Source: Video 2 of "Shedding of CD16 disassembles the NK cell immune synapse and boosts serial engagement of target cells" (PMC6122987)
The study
The authors activate human NK cells through two receptors, CD16 (which binds the antibody rituximab) and NKG2D (which binds the protein MICA), and examine perforin secretion, contacts with surfaces and interactions with target cells.

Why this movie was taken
It records live contacts between primary, IL-2-cultured human blood NK cells and glass coated with recombinant human MICA plus ICAM-1; a companion movie uses rituximab. No inhibitor is mentioned. Imaging is internal/interference reflection microscopy (IRM) on a confocal microscope at 37°C, greyscale, single panel. It is label-free: there is no fluorescent marker, and areas of cell membrane close to the glass usually look darker than the background. Images were recorded at one per second; the printed clock (read as min:s) runs from 00:00 to 31:35, which implies about 5 s between movie frames. A scale bar is drawn, but its length is not stated for the movie.

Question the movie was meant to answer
How do the size, shape and position of NK cell contacts with a MICA-coated surface behave over time?

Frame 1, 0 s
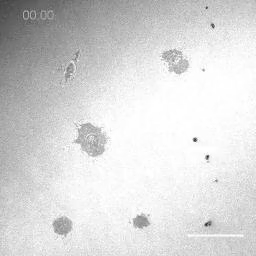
Each NK cell here is treating the coated glass as if it were a target cell, pressing its underside against it to build an immune synapse. From other work, NKG2D binding to MICA signals through the adaptor DAP10 to PI3K and Vav1, while the integrin LFA-1 grips ICAM-1. Together they drive actin polymerisation that spreads the cell edge, and in a mature synapse lytic granules move to the contact and release perforin. The movie asks whether NKG2D engagement holds that contact in place as a stable, symmetric synapse, or lets it change shape and migrate (a "kinapse"), which would affect how long a killer stays on one target.

Contact has already formed at the first frame, and the five cells are in different states. The largest, near the centre, has spread widely and sends thin, filopodia-like spikes past its edge; bright rings in its middle suggest that membrane there sits farther from the glass. A neighbour above has a two-lobed contact, while the two lower cells make smaller, compact ones, one nearly round. The fifth touches along a narrow, drawn-out strip with a separate tail-like patch, probably because it is polarised and crawling or only weakly attached. One frame cannot show whether any of them is moving.

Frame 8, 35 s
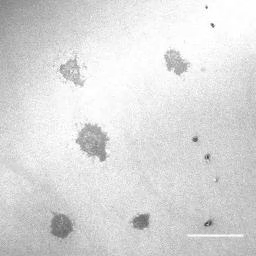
The narrow, strip-like cell is now spreading, turning a weak foothold into a broad contact within about half a minute. Its contact widens sideways into a triangle by 20 s. A separate patch of membrane then touches down beside it at 25 s, flattens, and has joined the main contact by 35 s. Probably an actin-driven protrusion reached over the glass, landed, and was held by NKG2D–MICA and LFA-1–ICAM-1 bonds, with the gap then closing. This favours the earlier "weakly attached" reading over crawling, since the cell has stayed largely in place.

The lower round cell is spreading too, in all directions: its contact grows by more than half over the 35 s and stays nearly round. The central cell, already well spread, pushes out a blunt lobe at its lower end while the rest of its footprint holds, so its contact becomes less symmetric. Such a one-sided protrusion could precede migration, but the cell has not moved yet. The two-lobed cell's contact narrows slightly as spikes at one lobe withdraw, and the smallest stays compact. Contacts are thus being remodelled locally, each cell on its own schedule.

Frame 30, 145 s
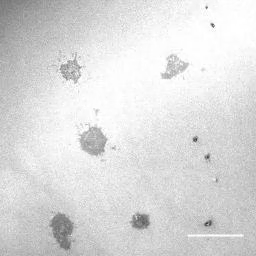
The NK cells keep reshaping their contacts without leaving their spots, and protrusion and retraction are still local to each cell. The central cell's lower lobe, raised earlier as a possible start to migration, lasts to about 115 s. It then shrinks back, leaving a smaller, rounder contact and a faint spot of adhesion where the lobe had been. Isolated patches beyond its edge at 145 s lie on previously untouched glass, so they are probably protrusions arching over and touching down to probe for ligand; a similar patch at 55 s was gone by 70 s.

The formerly strip-like cell also pulls in its tapered end and becomes compact, with dotted traces around it that are probably filopodia or retraction fibres. By contrast, the lower round cell spreads to about twice its first contact area but loses its symmetry, raising a corner by 60–80 s and a lobe on the opposite flank after about 110 s. The two-lobed cell fills in to a triangle, then extends a foot by 110 s, and lighter patches suggest parts of its underside are lifting. The smallest cell stays compact. Symmetry therefore appears reversible here.

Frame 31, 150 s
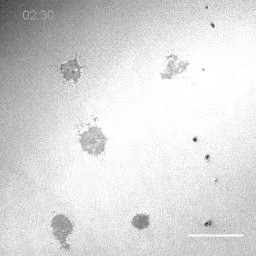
The central NK cell is withdrawing its probes within seconds, while its main contact holds its place. The outlying patch on one flank has gone, and the one above now lies closer to the cell edge. This supports the earlier reading of brief touchdowns: probably too few NKG2D–MICA and LFA-1–ICAM-1 bonds formed to hold them against actin-driven retraction.

The lower round cell is also losing grip on its newer lobe, which narrows to a thin neck with a ragged tip while the older, rounded part stays attached. The two-lobed cell's contact breaks into a patchier network within much the same outline, so its underside is probably lifting in places, though a brightness shift across the field may exaggerate this. The formerly strip-like cell keeps its compact contact and its fringe of fine spikes, and the smallest cell's contact becomes more uniform. No cell has changed position.

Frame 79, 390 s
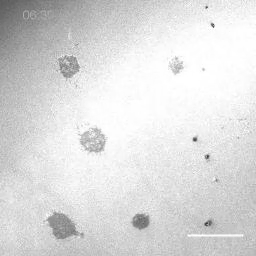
The NK cells mostly hold their sites while regaining and losing symmetry. The lower round cell withdraws its weakly held lobe, is nearly round by 230 s, then elongates after about 310 s and by 390 s extends a thin, patch-tipped process in a new direction. This supports reversible symmetry and suggests that actin polarity can be reset without the cell leaving.

The two-lobed cell is instead losing adhesion. Its contact shrinks to a small, speckled disc, mostly by 270 s and to well under half its starting area, and a patch that touches down beside it at 230 s fades rather than joining. Bonds are probably failing faster than protrusion replaces them.

The formerly strip-like cell throws out a tapered, branching process at 245–265 s, about as long as its contact is wide, and withdraws it by 270 s. Its contact settles about a sixth of its width toward that side, then stays, with dotted traces, probably retraction fibres, behind. So a large protrusion moved the anchored body only slightly. The central cell stays put but becomes speckled, while the smallest remains compact. New faint specks at the field's edge may be another cell touching down.

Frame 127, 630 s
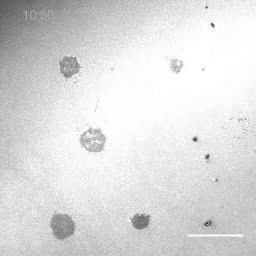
The NK cells are repeatedly breaking and restoring symmetry while staying anchored, so protrusion here looks more like local searching than migration. The formerly strip-like cell extends a speckled process to one side at 430 s, a necked patch on its upper flank at 510 s and a tapered foot on its lower flank at 550 s, yet is compact again by 590 s. Its earlier shift has therefore not become sustained crawling. The lower round cell withdraws its process by 470 s, sends out another in a new direction at 550 s, then is nearly round by 630 s. Probably, brief bursts of actin polymerisation at changing sites are outcompeted by contraction and by NKG2D and LFA-1 bonds under the main body.

The two-lobed cell hangs on: its contact fragments most at 510 s, then partly recovers, so its loss of adhesion has levelled off. The central cell holds its outline, though larger lighter patches suggest membrane lifting inside. The smallest stays compact, and the specks at the field's edge persist without consolidating into a contact.

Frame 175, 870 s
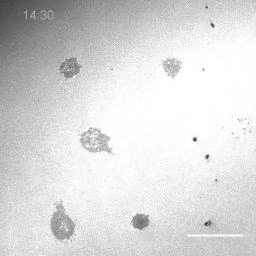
The two-lobed NK cell regains adhesion, so its earlier shrinkage was reversible. Its contact is small and broken until about 710 s, then fills in and widens, mostly between 750 and 810 s. It spreads mainly on the side toward the formerly strip-like cell, so its centre shifts modestly that way. Probably renewed actin-driven protrusion brought enough membrane down for NKG2D and LFA-1 bonds to outpace detachment.

The other cells keep probing from anchored bodies. The formerly strip-like cell sends a thin process toward the central cell from about 760 s, and at 775 s a patch touches down at its far end. A foot from the cell nearly meets the patch at 790–800 s, but the foot is gone by 810 s and the patch by 840 s, so this was probably that cell's own far-reaching protrusion, landing briefly and failing to hold. The lower round cell drops a lobe seen at 710 s, then by 830 s sends a process out from a nearly opposite side, which persists. That reversal argues against a fixed migration axis. The central cell stays rounded until about 850 s, then grows a tapered extension, while the smallest remains compact.

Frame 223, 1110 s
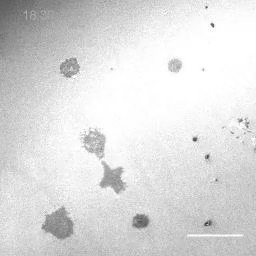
A second broad foothold grows out of the central NK cell while the original contact stays. The tapered extension seen at 870 s becomes a lobe by 910 s and enlarges, its neck thinning to a speckled strand by 1070–1080 s. By 1110 s a star-shaped contact, about as large as the older one, stands across a thin gap, and the older contact's far margin is breaking into dots. Because the foothold arose as a continuous outgrowth, one cell stretching between two attachments is the simpler reading. IRM shows only membrane near the glass, however, so a second cell crawling out from on or beside the first is not excluded.

The lower round cell holds two necked processes roughly at right angles to each other at 930–990 s, loses both by 1030 s, then spreads into a wider, angular contact without leaving. The two-lobed cell forks into two short processes at 980–1010 s, becomes ragged, then shrinks to a small disc, so its regained adhesion was temporary. The formerly strip-like cell throws out a large foot at 1000–1005 s, which breaks off and is gone by 1020 s, and a thin process on the opposite flank at 1085–1090 s. The smallest cell stays compact.

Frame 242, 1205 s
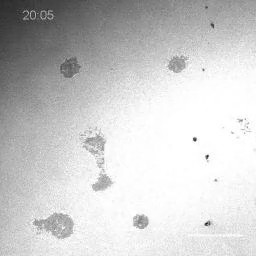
The central NK cell's two footholds behave like parts of one stretched cell. The star-shaped contact withdraws its arms and shrinks to a flat patch by 1160 s, and it shifts slightly sideways rather than moving away. The strand between them never settles: it bridges the gap almost completely at 1155, 1170 and 1205 s and breaks into specks in between, each change taking only 5–10 s. That is too quick for a new protrusion to grow across, so membrane probably spans the gap throughout, hovering near the glass. The older contact meanwhile breaks into dots at its far end while holding beside the bridge. Probably one polarised cell is keeping a leading foothold and peeling off its rear, perhaps the start of a slow shift, although two touching cells remain possible.

The lower round cell draws in its angular corners and rounds its main body, channelling protrusion into a single side process, clear by 1160 s and patchy-tipped by 1205 s. The two-lobed cell's small disc widens by 1140 s and grows short spikes, so it is regaining adhesion again. The formerly strip-like cell and the smallest cell stay compact and in place.

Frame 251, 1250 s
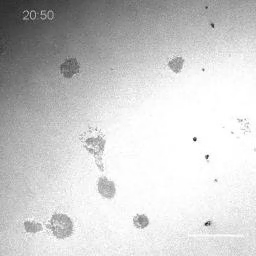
Two NK contacts now span two footholds, with the membrane between repeatedly lifting off and settling. The lower round cell's side process widens into a broad foot by about 1220 s. Its neck then thins, opens at 1240 s, is whole again at 1245 s, and at 1250 s a smooth patch lies beyond a gap while the main body keeps its place. Because this patch grew out of a continuous process and rejoined within 5 s, it is probably still joined to the cell by membrane just above the contact plane.

The central bridge does the same. It joins the two footholds around 1210–1220 s, then breaks, and the piece left in the gap touches the newer foothold at 1245 s and the older contact at 1250 s. The newer foothold rounds into a uniform oval and edges farther away. A bridge that flickers in this way did not consolidate, but it has not clearly parted either, so it does not settle whether one cell or two is involved.

The two-lobed cell extends a short process by 1220–1230 s, then withdraws it, leaving a slightly smaller, angular contact, so its recovery has stalled. The formerly strip-like and smallest cells hold steady.

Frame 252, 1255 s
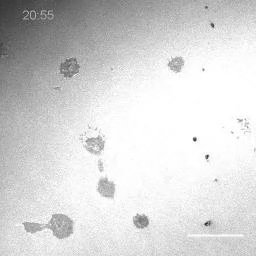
The lower round NK cell re-lays its membrane across the gap within 5 s. Its detached foot is again joined to the main body by a thin, continuous neck, and the foot's outer end draws to a point. This supports the earlier reading that patch and body are one cell whose connecting membrane had only lifted off the glass. The main body stays put and bulges toward the neck, so protrusion is probably still directed along this side.

Between the central footholds the older contact's tail loses its base, leaving a small patch isolated in the gap. The newer foothold turns angular but holds its place, so the two are not moving apart at this moment. Fragments of this bridge have touched either foothold in turn over the last seconds, so the patch could belong to either, and one cell or two remains unresolved.

The formerly strip-like cell's contact becomes patchier, and a faint streak of membrane touches down nearby, probably a brief probe. The two-lobed and smallest cells hold steady.

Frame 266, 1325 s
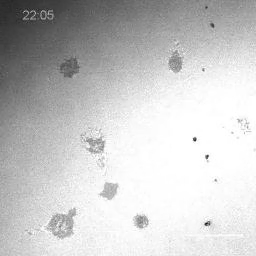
The lower round NK cell reverses its polarity without leaving its site. Its foot shrinks from 1265 s and the neck breaks into dots, leaving only faint traces by 1325 s. Meanwhile the far side of the body rises to a corner at 1280 s and a distinct process by 1290 s, which then becomes blunter. My suggestion that protrusion was still directed along the foot's side did not hold. The new process grows while the old foot is still shrinking, so the two sides probably compete for actin and membrane; lighter patches suggest the underside is also lifting.

The streak beside the formerly strip-like cell was its own probe: a thin process links them at 1265 s and is gone by 1270 s. The central bridge spans the whole gap again at 1260 and 1270 s, then breaks for the rest of the interval, leaving a tail that comes and goes on the older contact. The newer foothold shrinks by about a third by 1290 s, then re-spreads slightly farther away. The link is therefore weakening, whether within one cell or between two.

The two-lobed cell narrows, and speckled touchdowns appear beyond one end by 1325 s. The smallest keeps its outline but becomes patchier inside.

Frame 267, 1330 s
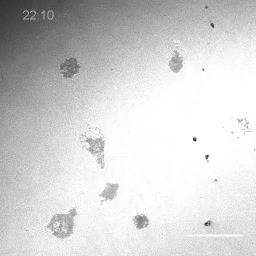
The older central NK cell re-lays membrane on the side facing the newer foothold within 5 s, as the scattered specks there become a continuous, tapered tail while the body holds its place. A similar tail was present seconds earlier, at 1310–1320 s, so this is probably one membrane process hovering near the glass, close enough at times for NKG2D and LFA-1 to bind. The dots along its opposite margin look fainter, but such dots have come and gone before, so a shift of adhesion toward the tail is only a guess. The newer foothold stays separate across a clear gap and turns ragged as its corners soften, so whether it is a second cell is still not settled.

The lower round cell loses nearly all traces of its old foot but keeps the newer process, completing its polarity switch. The two-lobed cell's speckled touchdowns mostly lift off without consolidating. The formerly strip-like cell and the smallest cell hold steady.

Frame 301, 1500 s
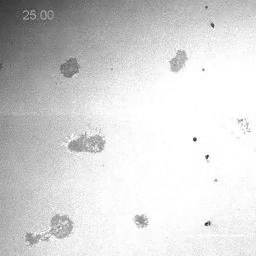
The central NK cell probably gives up its distant foothold and reinvests in its main contact. The newer foothold shrinks steadily from 1360 s to a small dot by about 1420 s and is gone by 1445 s, while the older contact's tail breaks off and fades. From about 1415 s, the older contact extends a broad lobe from a different flank, while its body stays put. The overlap in timing favours one cell redistributing actin and membrane, although a second cell could have detached. The fresh lobe is uniform beside the speckled older region, as the foothold was, so uniformity probably marks newly laid contact.

The lower round cell's polarity switch was not final: its process becomes a necked foot by 1385 s and is lost by 1445 s, while protrusion resumes on the earlier foot's side. That lobe broadens until 1470 s, then thins to a speckled neck with a ragged end.

The formerly strip-like cell makes a large foot from 1385 s, its tip reaching about one and a half contact widths beyond the edge at 1405 s, yet is compact by 1420 s. The two-lobed cell spreads, then elongates. The smallest lands isolated dots beside itself that do not join, and its contact has shrunk to roughly two-thirds of its early area.

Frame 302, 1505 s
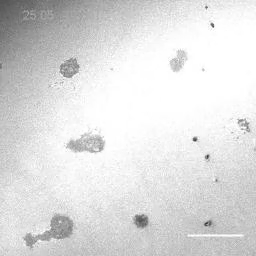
The lower round NK cell re-lays its thinning neck within 5 s, so the speckled strip becomes a continuous band joining body to foot. The foot's end also reaches slightly farther out, and the pale patches under the main body largely fill in. As at 1255 s, the connecting membrane had probably only lifted just off the glass, close enough for NKG2D and LFA-1 to bind again; whether the foot will last cannot be told from this. The smallest cell likewise looks fuller and less ragged. Field brightness changes between these frames, most strongly over these two lower cells, so both recoveries may be partly optical.

Other cells change differently over the same 5 s. The central cell's fresh lobe narrows to a tapered tip while the body holds, and the two-lobed cell pinches at its waist. The formerly strip-like cell scatters new specks of contact beyond its lower flank, probably a probe just touching down. The specks at the field's edge look denser, but still form no solid contact.

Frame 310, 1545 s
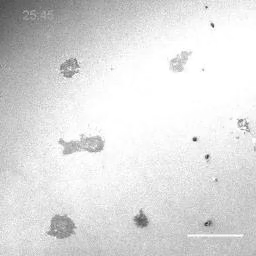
The lower round NK cell gives up its foot and returns to a broad, nearly round contact on its original site. Its neck breaks into specks at 1510 s, is briefly whole at 1520 s, and is open from 1525 s; the isolated foot shrinks, only traces remain at 1540 s, and the body widens with short, angular corners. The re-laid neck thus lasted only seconds. Contraction probably outpaced adhesion there, returning membrane and actin to the body.

The central cell does the opposite: its fresh lobe advances, blunts by 1520–1530 s, then forks by 1545 s as the waist behind narrows and turns speckled. The older end still holds, so the cell is stretching rather than migrating.

The formerly strip-like cell's specks join into a thin, branching process at 1510 s, which is gone by 1530 s, supporting a brief probe. The smallest cell lands a patch at 1535 s that merges into a short point by 1545 s, unlike the isolated dots it dropped before. The two-lobed cell extends a narrow tip.

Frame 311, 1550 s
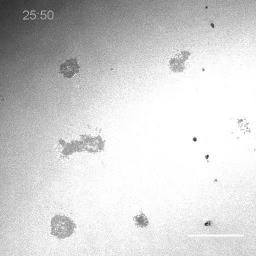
The NK cells are pulling in their newest, smallest protrusions while their main contacts hold, so these last extensions have not become lasting footholds. The smallest cell's short point, landed only seconds earlier, has nearly gone, making it another brief probe. The lower round cell loses the angular corner on its lower flank, leaving a smoother, rounder margin. The two-lobed cell's narrow tip blunts into a lobe, with patchier contact beside its neck.

The central cell shifts its adhesion toward its front. Its speckled waist fills into a broader, more continuous band, while the older end opens into larger pale patches and a ragged edge. Specks now fringe the forked tip, probably membrane touching down or lifting just off the glass. New NKG2D and LFA-1 bonds may be forming behind the front as the rear loosens, but the rear has not left its site, so this is still stretching.

Field brightness shifts here, so the thinning of the specks at the field's edge may not be real detachment.

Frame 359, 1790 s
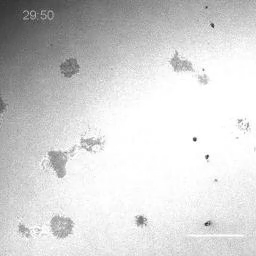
The central NK cell now shifts most of its adhesion onto new glass, the closest any cell here has come to migrating. Its front first shrinks to a small patch behind a thin, speckled link by 1600–1630 s, then broadens by 1670–1710 s into a smooth contact larger than the rear. The old site shrinks to a ragged remnant by 1790 s, still linked by a broken strand. Actin-driven spreading at the front is probably outpacing adhesion loss behind, but the rear has not let go, so I would call this slow, incomplete relocation.

The lower round cell repeats its anchored search: a point on one flank at 1590 s is gone by 1630 s. An opposite foot then grows almost as large as the body's contact, separates from it by about 1730 s and shrinks. The two-lobed cell switches its protrusion to another flank, lengthens it, and by 1790 s leaves a separate patch beyond a gap.

The formerly strip-like cell's probes vanish within 40 s. The smallest cell stays in place but keeps losing contact, to about half its early area. At the field's edge, membrane touches down briefly at 1555 and 1605 s, then forms a lasting contact from 1775 s, probably another cell arriving.

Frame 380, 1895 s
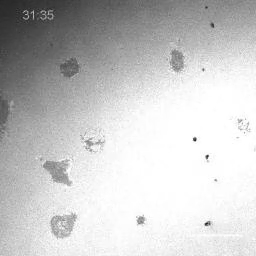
The central NK cell completes its shift onto new glass, so one contact has now moved clear of its old site, by about one and a half contact widths. The strand to the rear persists to about 1860 s while the front broadens into a triangle, then is gone by 1880 s. Adhesion there probably gave way under contraction as actin-driven spreading held the front. A dotted, ring-like remnant stays behind, perhaps membrane left on the glass or a weakly attached second cell.

The other established cells stay at fixed sites. The formerly strip-like cell throws out a large speckled process by 1810 s and loses it by 1830 s. The lower round cell's foot regrows by 1810 s, so its earlier shrinkage was not final, then edges outward, shrinks and is gone by 1880 s as a corner rises on the opposite side. The two-lobed cell drops its separate patch and rounds into an oval, while the arriving edge cell spreads. The smallest cell's contact falls to about a third of its early area without moving, probably because bonds at its margin fail and are not replaced. On MICA plus ICAM-1, these contacts stay dynamic and often asymmetric, but sustained relocation is rare.

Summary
NK cells press against MICA and ICAM-1 as if against a target. From other work, NKG2D signalling drives actin to spread the contact while LFA-1 grips it; on similar surfaces MICA imposed symmetrical spreading and slowed migration in an NK line (PMC2707003). Here, two contacts spread early (the strip-like cell within 35 s, the lower round cell doubling by 145 s), and all were then remodelled. The lower round cell kept its site for 31 min while raising and withdrawing processes on different flanks. The formerly strip-like cell stayed compact but threw out large, brief processes (250, 1000, 1405, 1810 s), each gone within about 30 s.

The two-lobed contact shrank to a speckled disc (630 s), partly regrew (870 s), shrank and regrew again (1110–1140 s) and ended oval. The smallest cell barely protruded and lost about two-thirds of its contact, mostly after 870 s.

The central contact formed a distant foothold (1110 s), lost it by 1445 s, then extended elsewhere and separated from its old site by 1880 s. This is probably one cell relocating, though a second cell remains possible.

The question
Partly answered. For these cells, size and shape are dynamic, while position is mostly stable. The lower round contact is nearly round at 0 and 630 s, has a detached foot at 1250 s, a necked one at 1505 s and a corner at 1895 s, always around the same body. The two-lobed contact falls to about a third of its first area (630 s), then partly regrows; the smallest declines without regrowing. Only the central contact relocates, by about one and a half contact widths between 1505 and 1895 s. Contacts are therefore anchored without being steadily symmetric. Five established contacts, uncertain cell boundaries and no comparison surface in this movie prevent generalisation, and the behaviour cannot be assigned to MICA rather than ICAM-1.

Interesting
First, the relocated central contact leaves a dotted ring with a bar near its original outline (1895 s), and dots already trace part of that margin at 1250 s. It may be membrane left behind, retraction fibres or a weakly attached cell. I am confident of the pattern but not its identity; membrane dye plus NKG2D and LFA-1 labelling would test it.

Second, protrusions switch flanks around a fixed body, and the strands to distant footholds open and close within 5 s (1240–1270 s). The strands are probably membrane hovering just above the glass. Competition for actin or membrane could let a killer search without letting go. The switching is clear, the mechanism a guess; actin imaging with Arp2/3 or ROCK inhibition, and ICAM-1 alone, would test it.

Third, adhesion is lost in place: reversibly in the two-lobed contact, steadily in the smallest, and as pale patches that open and refill beneath several cells. This could be bond loss, contraction after spreading (seen on NKG2D antibody, PMC2707003), or local lifting related to secretion. The area changes survive comparison at matched background; the brief patches are less certain because brightness shifts. IRM combined with granule, perforin and NKG2D imaging would separate these.

